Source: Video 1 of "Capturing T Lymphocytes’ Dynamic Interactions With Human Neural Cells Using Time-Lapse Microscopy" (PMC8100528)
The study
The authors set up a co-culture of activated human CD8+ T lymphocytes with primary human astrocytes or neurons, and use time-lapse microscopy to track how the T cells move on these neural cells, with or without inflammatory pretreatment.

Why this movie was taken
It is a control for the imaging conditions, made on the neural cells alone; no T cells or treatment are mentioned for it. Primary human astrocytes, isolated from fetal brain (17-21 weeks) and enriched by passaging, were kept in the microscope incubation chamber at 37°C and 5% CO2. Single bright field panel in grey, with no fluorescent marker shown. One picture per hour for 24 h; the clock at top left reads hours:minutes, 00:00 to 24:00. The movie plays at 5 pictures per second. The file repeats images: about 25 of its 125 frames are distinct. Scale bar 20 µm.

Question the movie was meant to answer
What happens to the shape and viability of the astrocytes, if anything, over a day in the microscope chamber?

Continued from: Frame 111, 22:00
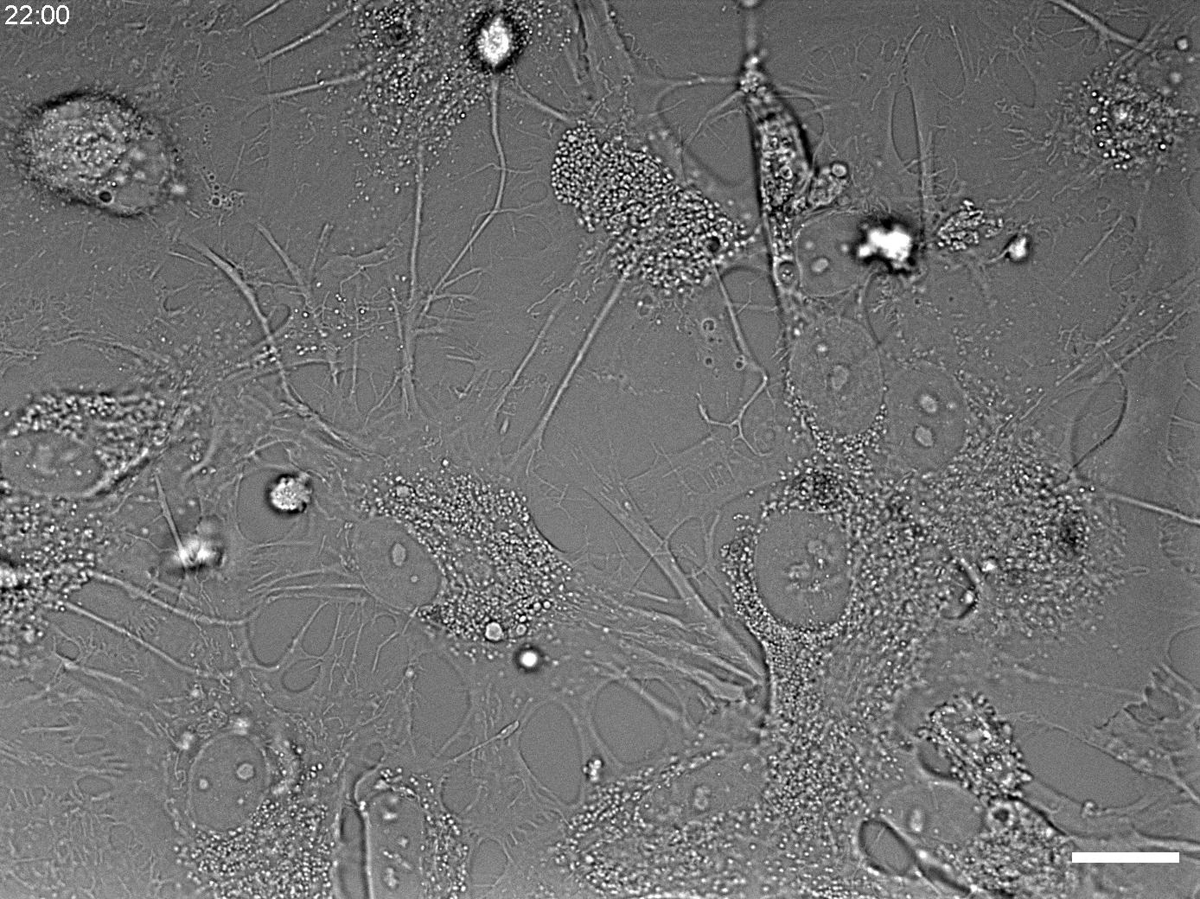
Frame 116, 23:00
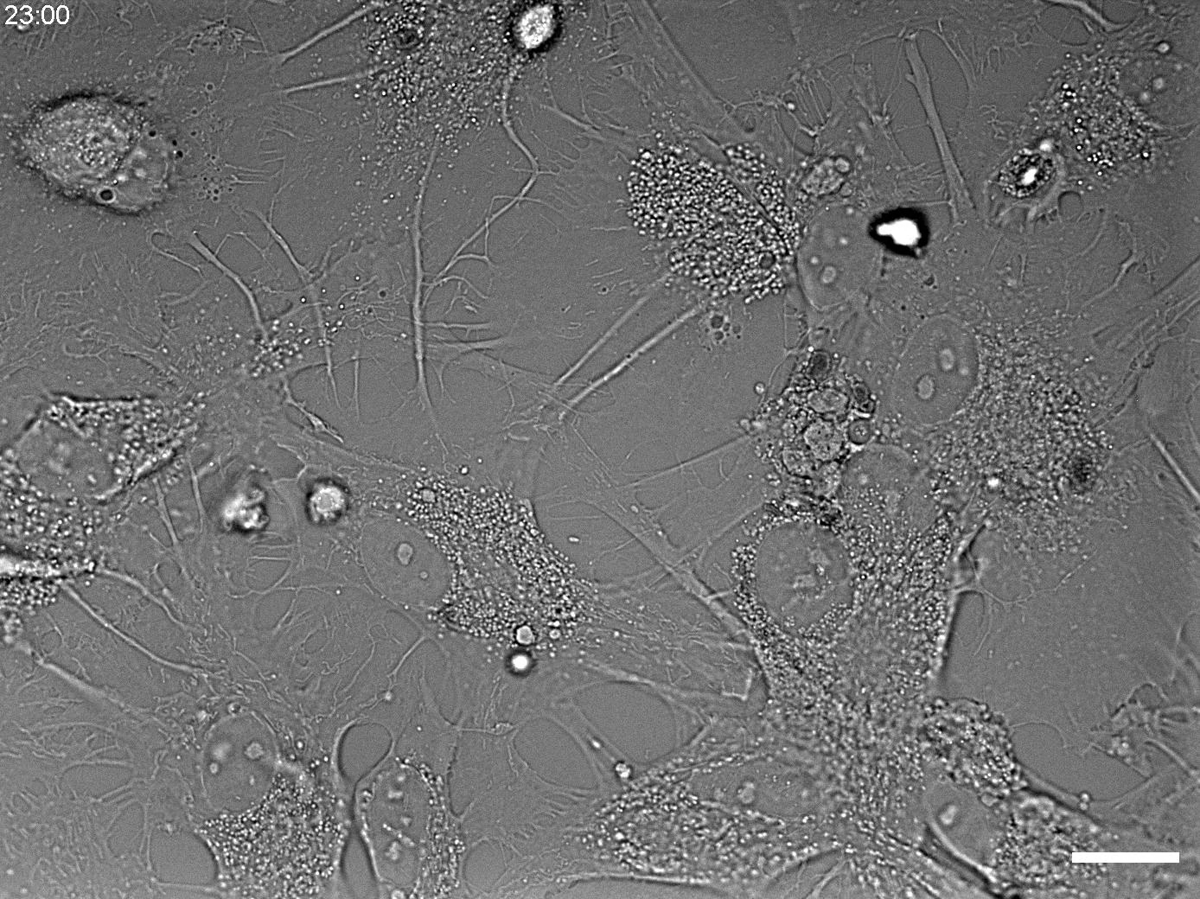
The vacuolated spindle has lost its upper attachment and recoiled along the taut neck, probably completing the retraction of a migrating cell's rear now that its nucleus has gone ahead. Its stretched body is gone, forked strands remain where it was anchored, and a cluster of large rounded bodies now sits about 50 µm away beside the two nuclei, including the dotted vacuole that was in the neck. Release of stored tension would carry the contents this far within an hour. Swollen vacuoles fit best, since the nearby nuclei are smooth; fragments of a separate dying cell are less likely but not excluded.

The second nucleus has advanced about 20 µm, close behind the almost stationary leader. The upper-right astrocyte's two-nucleolus nucleus has moved back about 9 µm as its granule field parts from that pair, so it is a separate cell.

A small granular cell with a spiky, spread margin and bright core now lies near the former fragments. It may be the shrunken patch respreading, perhaps after engulfing the bright piece, which weakens my reading of that patch as a dying cell. The larger bright mass has compacted, consistent with a corpse or debris. Clearly visible astrocyte nuclei remain uncondensed.

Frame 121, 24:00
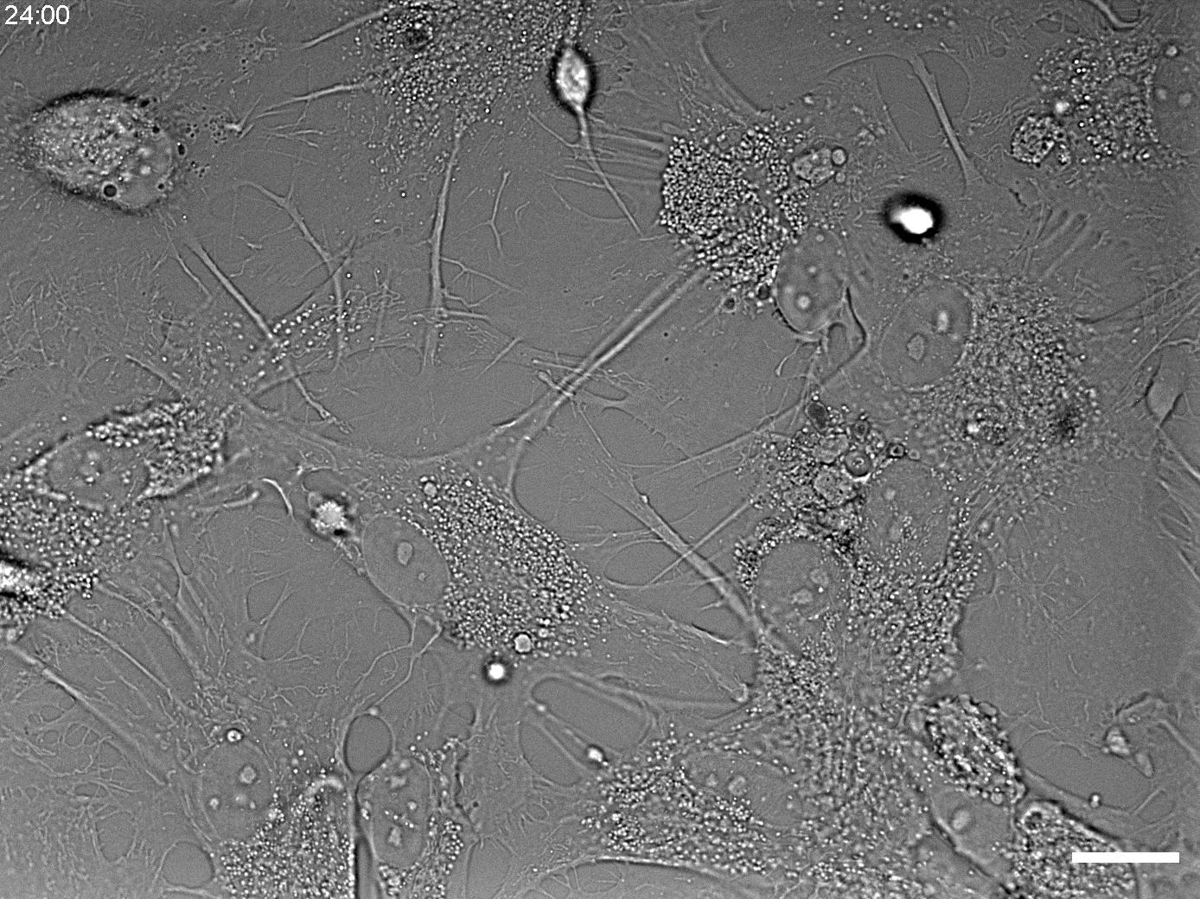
The astrocytes end the day attached and still remodelling their contacts. Two strands from the upper granular cell have merged into one taut cable meeting the central cell's arched upper margin. This probably reflects shared tension bundling processes, though lateral sliding is possible. The upper cell's nearby nucleus has shifted about 6 µm, and thin cytoplasm beneath it has drawn back to forked strands, probably retraction from remaining adhesions.

The rounded bodies from the recoiled spindle have spread slightly but keep their outlines, including the dotted one, which suits retained vacuoles better than a disintegrating cell. The second nucleus beside them has moved about 7 µm and stays smooth; the leader has barely moved.

The teardrop cell has moved about 12 µm and replaced its bent process with a straight one, keeping another opposite, so it looks alive and migratory. The spiky cell is now a compact granular body, weakening the respreading reading. The larger globule-packed body on the neighbour keeps a whole outline, so it has not fragmented.

Over 24 h, clearly visible astrocyte nuclei stayed uncondensed. Chamber conditions appear compatible with survival of most spread astrocytes, but shape is not a direct viability assay.

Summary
Astrocytes balance adhesion against cytoskeletal tension: while some contacts hold, others release, so a flat, attached cell can still migrate and rearrange its organelles. From 00:00 to 05:00, these cells opened and closed gaps, shifted their nuclei and exchanged contacts, each at its own pace. Between 05:00 and 08:00, a small tripolar cell vanished and a refractile body appeared nearby; whether the two are the same is unproven. From 10:00 to 15:00, a neighbour moved away from the central astrocyte while their strand persisted, and the central nucleus followed in steps, probably but not certainly pulled; by 19:00 one tether had probably let go. Two nuclei lay side by side in a granular, vacuolated cell body from 13:00. One passed down its narrow neck between 17:00 and 21:00, the second probably followed by 22:00, and by 23:00 the emptied, vacuolated rear had recoiled after them. At 24:00 most astrocytes remained spread, with taut processes still being remodelled.

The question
The movie answers partly. Astrocyte shape changes continually and often reversibly, without progressive rounding or retraction across the field; 00:00, 05:00, 15:00, 20:00 and 24:00 show spread cells with smooth nuclei and distinct nucleoli. Survival of most spread astrocytes therefore looks compatible with the chamber. Death is not excluded: one small two-part cell probably fragmented at 22:00, and the fate of the tripolar cell lost by 06:00 is unknown. The spindle's collapse at 23:00 fits rear retraction better than death. There is no viability dye, replicate field or incubator comparison, cells cross the field edges, and hourly pictures miss brief events. Shape is answered fairly clearly here; viability only indirectly.

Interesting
1. An uncondensed nucleus passed through a narrow neck (17:00–21:00), and a second appeared below it as the spindle lost its own (22:00). Cytoskeletal force on the nuclei could drive this. I am confident of the first passage, fairly confident of the second, and unsure of the mechanism or whether one binucleate cell or two cells were involved. Membrane, nuclear and lysosomal labels with faster imaging, plus myosin II or LINC-complex inhibition, would test it.

2. Clear vacuoles appeared within an hour in a granular cell (20:00), regrouped with the largest shrinking by 21:00, and a few persisted later. Macropinocytosis or endosome swelling could explain them. I am sure of the vacuoles, unsure of their origin. Fluorescent dextran uptake with and without EIPA, alongside endosome markers, would help separate these.

3. Small, compact cells changed shape and moved among the astrocytes, notably the teardrop cell (18:00–24:00). They could be microglia, which are known to contaminate primary astrocyte cultures (PMC3419615), progenitors or poorly spread astrocytes; I have low confidence in any identity. Staining the same field afterward for IBA1, GFAP and SOX2 would test this.

